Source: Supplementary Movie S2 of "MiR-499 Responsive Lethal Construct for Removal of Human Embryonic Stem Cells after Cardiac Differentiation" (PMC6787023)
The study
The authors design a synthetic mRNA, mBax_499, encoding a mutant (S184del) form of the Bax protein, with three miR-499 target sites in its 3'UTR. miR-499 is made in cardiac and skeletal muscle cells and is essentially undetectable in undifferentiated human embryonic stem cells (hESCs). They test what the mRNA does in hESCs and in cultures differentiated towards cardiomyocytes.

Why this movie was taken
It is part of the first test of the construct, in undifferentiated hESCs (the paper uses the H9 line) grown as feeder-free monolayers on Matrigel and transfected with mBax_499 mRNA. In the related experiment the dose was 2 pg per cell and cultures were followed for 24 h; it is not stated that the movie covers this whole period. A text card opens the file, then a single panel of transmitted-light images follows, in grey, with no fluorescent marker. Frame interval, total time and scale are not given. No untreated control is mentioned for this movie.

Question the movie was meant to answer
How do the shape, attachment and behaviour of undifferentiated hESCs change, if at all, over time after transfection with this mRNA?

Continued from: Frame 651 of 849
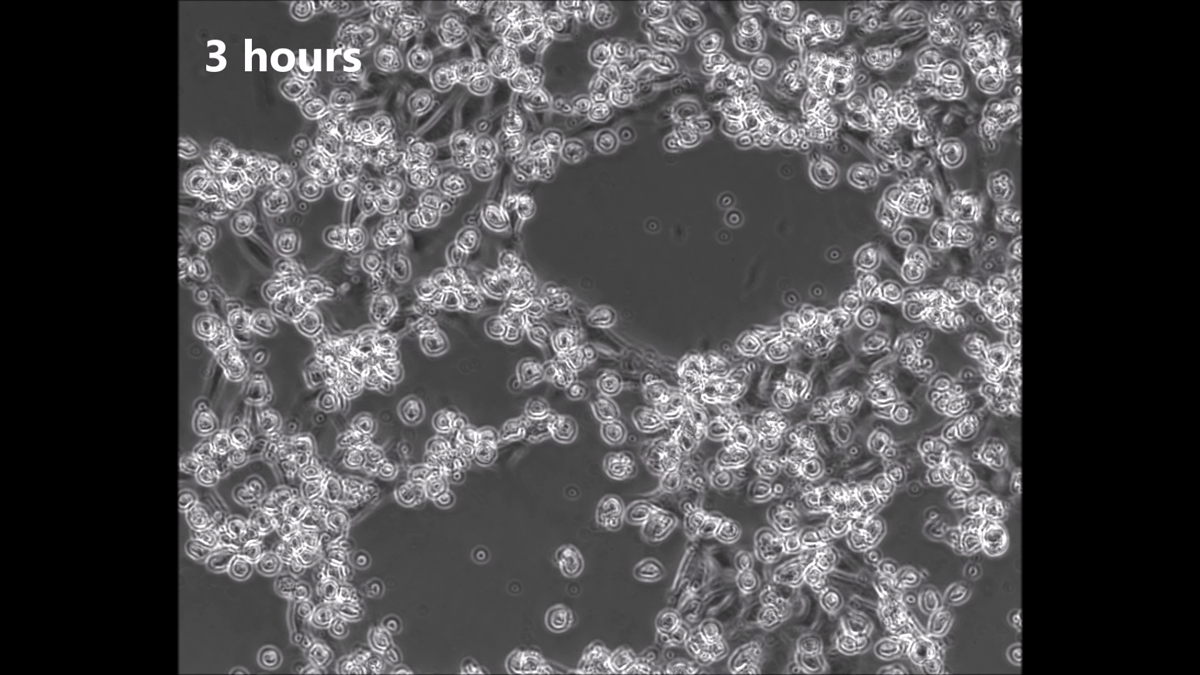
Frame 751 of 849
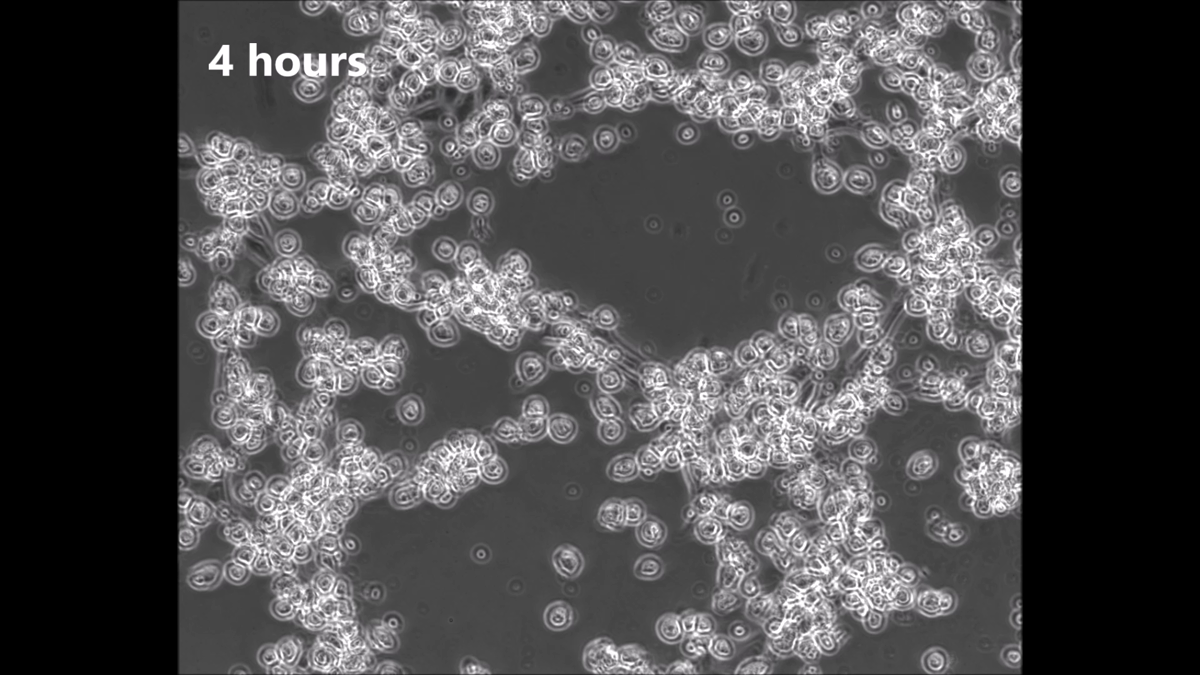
The hESC sheet is now contracting into dense aggregates, and few flat cells remain to anchor it. Near the lower border, a loose mesh of rounded and elongated cells draws into compact masses, while a neighbouring group condenses into an island cut off from the rest. The chain between the two lower gaps snaps, leaving one tight clump and a few stranded cells, and the large gap extends as its side border is pulled into a cluster.

Isolated cells barely move, so drift cannot explain this. Tension passed through surviving contacts is the likelier cause, with taut strands still bridging some clumps. Such contraction needs ATP, so some cells, dying or not yet committed, probably still have it. Tightening is greatest early and then slows, perhaps as load or energy runs down.

The isolated cells stay rounded and never respread, which fits commitment to death. However, many bodies remain whole and refractile, and widespread fragmentation is not evident, so detachment is clearer here than completed apoptosis.

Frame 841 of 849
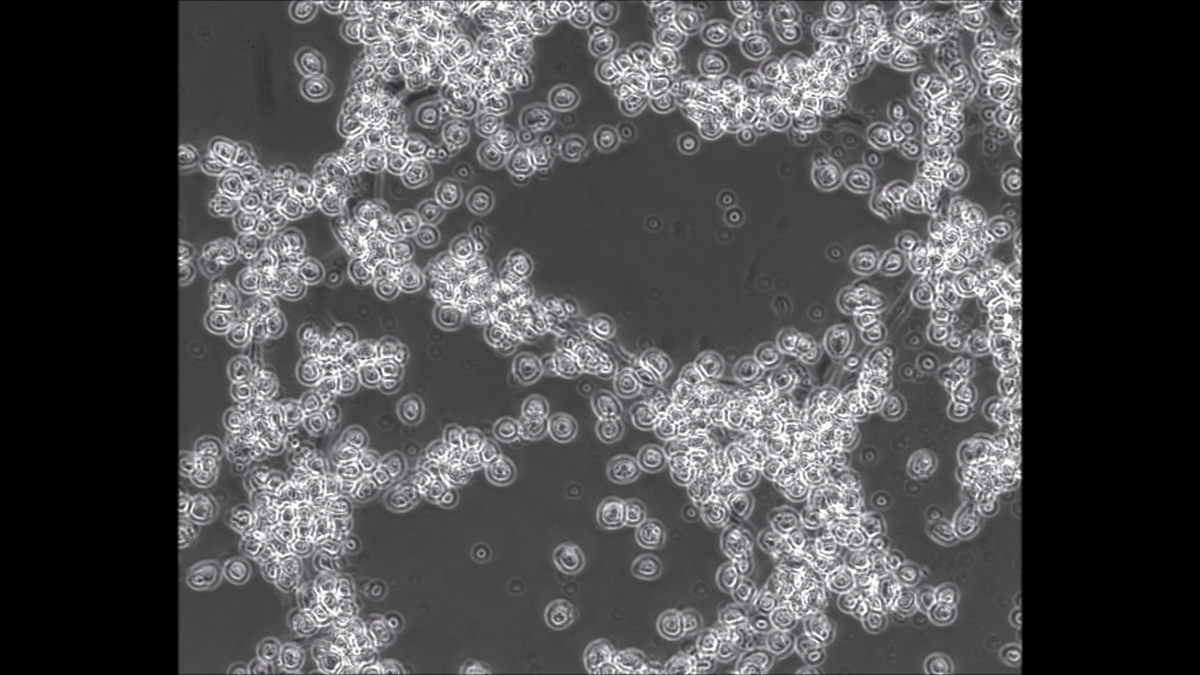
The hESC network is now close to its final extent past the 4 h mark: bare Matrigel gains only about one percentage point of the field over this stretch, yet remaining tension still rearranges the clumps locally. Above the large gap, the thin strand linking a band of cells to the neighbouring cluster snaps, the band recoils into a denser mass and a rounded cell is left behind. Along one side of the culture, a satellite clump is drawn toward a larger one as the processes between them shorten, until their cells meet. The larger clump shifts toward a third, while the chain beside the large gap stays joined for most of the interval and then parts late into two tight masses. Contacts hold until pull probably exceeds their strength, with residual actomyosin the likely source.

Elongated cells among the upper clumps have largely given way to rounded ones, though a few taut strands persist. The compact island at the opposite side loses its round outline as it joins the cells next to it, while one or two cells trail from it and touch a neighbour that has not moved.

Isolated cells stay in place without respreading, so loss of spreading looks lasting. Most bodies remain whole and refractile, which fits apoptosis without widespread lysis, but mutant Bax cannot be separated from transfection toxicity here.

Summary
Ribosomes can translate the transfected mRNA in the cytosol, and hESCs essentially lack the miR-499 that would silence it. From other work, Bax lacking Ser184 favours mitochondria, where it can permeabilise the outer membrane and activate caspases. The movie shows only the downstream changes in cell shape.

At the start, labelled 10 min, most hESCs are spread and attached, although gaps already interrupt the sheet. By 20 min a few cells carry round bulges, by 30 min some are lobed, as in blebbing, and by 50 min scattered cells have collapsed. Collapse then spreads by similar steps from image to image. At the 2 h label roughly half the cells are rounded or gathered in clumps, with many elongated cells still between them. From then until past 4 h, the sheet pulls apart into aggregates joined by thin strands. Bare Matrigel grows from about a quarter of the field to nearly two fifths, mostly before the 4 h label; after that the network mainly rearranges. Matrix grip probably fails before cell-cell contacts, while residual actomyosin tension draws neighbours together. Isolated cells stay rounded, and most bodies remain whole and refractile.

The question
After transfection, the hESCs lose their spread shape, round up, often bleb, and withdraw from the Matrigel into aggregates, with no respreading seen in cells that could be followed. Frame 211 shows the mostly spread start, 331 the scattered collapse, 551 its spread to roughly half the cells, and 651–841 the break-up of the sheet.

The movie answers the descriptive question clearly for shape and behaviour, and partly for attachment, because many rounded cells still hold their positions. It supports apoptosis-like death within hours but does not prove it: no caspase or viability marker is present. Without an untreated or control-mRNA culture, and with the clock's zero undefined and its spacing irregular after 100 min, it cannot assign the response to mutant Bax or give reliable late rates.

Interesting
First, collapse is staggered over hours although all cells were transfected together. Cells may differ in mRNA dose or Bax threshold, or dying neighbours may destabilise the rest. I am confident of the staggering, not its cause or its rate in real time. Co-delivering a fluorescent-protein mRNA and tracking caspase activation in sparse and dense cultures would separate these.

Second, contacts seem to outlast matrix grip, and strands still snap and recoil past the 4 h label even though overall tightening has nearly stopped. Dying or uncommitted cells may still generate tension. I am fairly sure of contraction, since isolated cells barely move; actomyosin is a guess. ROCK or myosin inhibition, with E-cadherin and integrin imaging and traction measurements, would test it.

Third, early collapsed cells are often lobed, yet late cells look mostly whole and rounded. Late cells may be detaching before completing apoptosis, or dying without blebbing. I have low confidence in this contrast, because focus shifts at the 2 h label and can hide lobes in cells that were lobed before. Annexin V, a membrane-impermeant dye and caspase inhibition, plus replating rounded cells, would show which are committed to die.

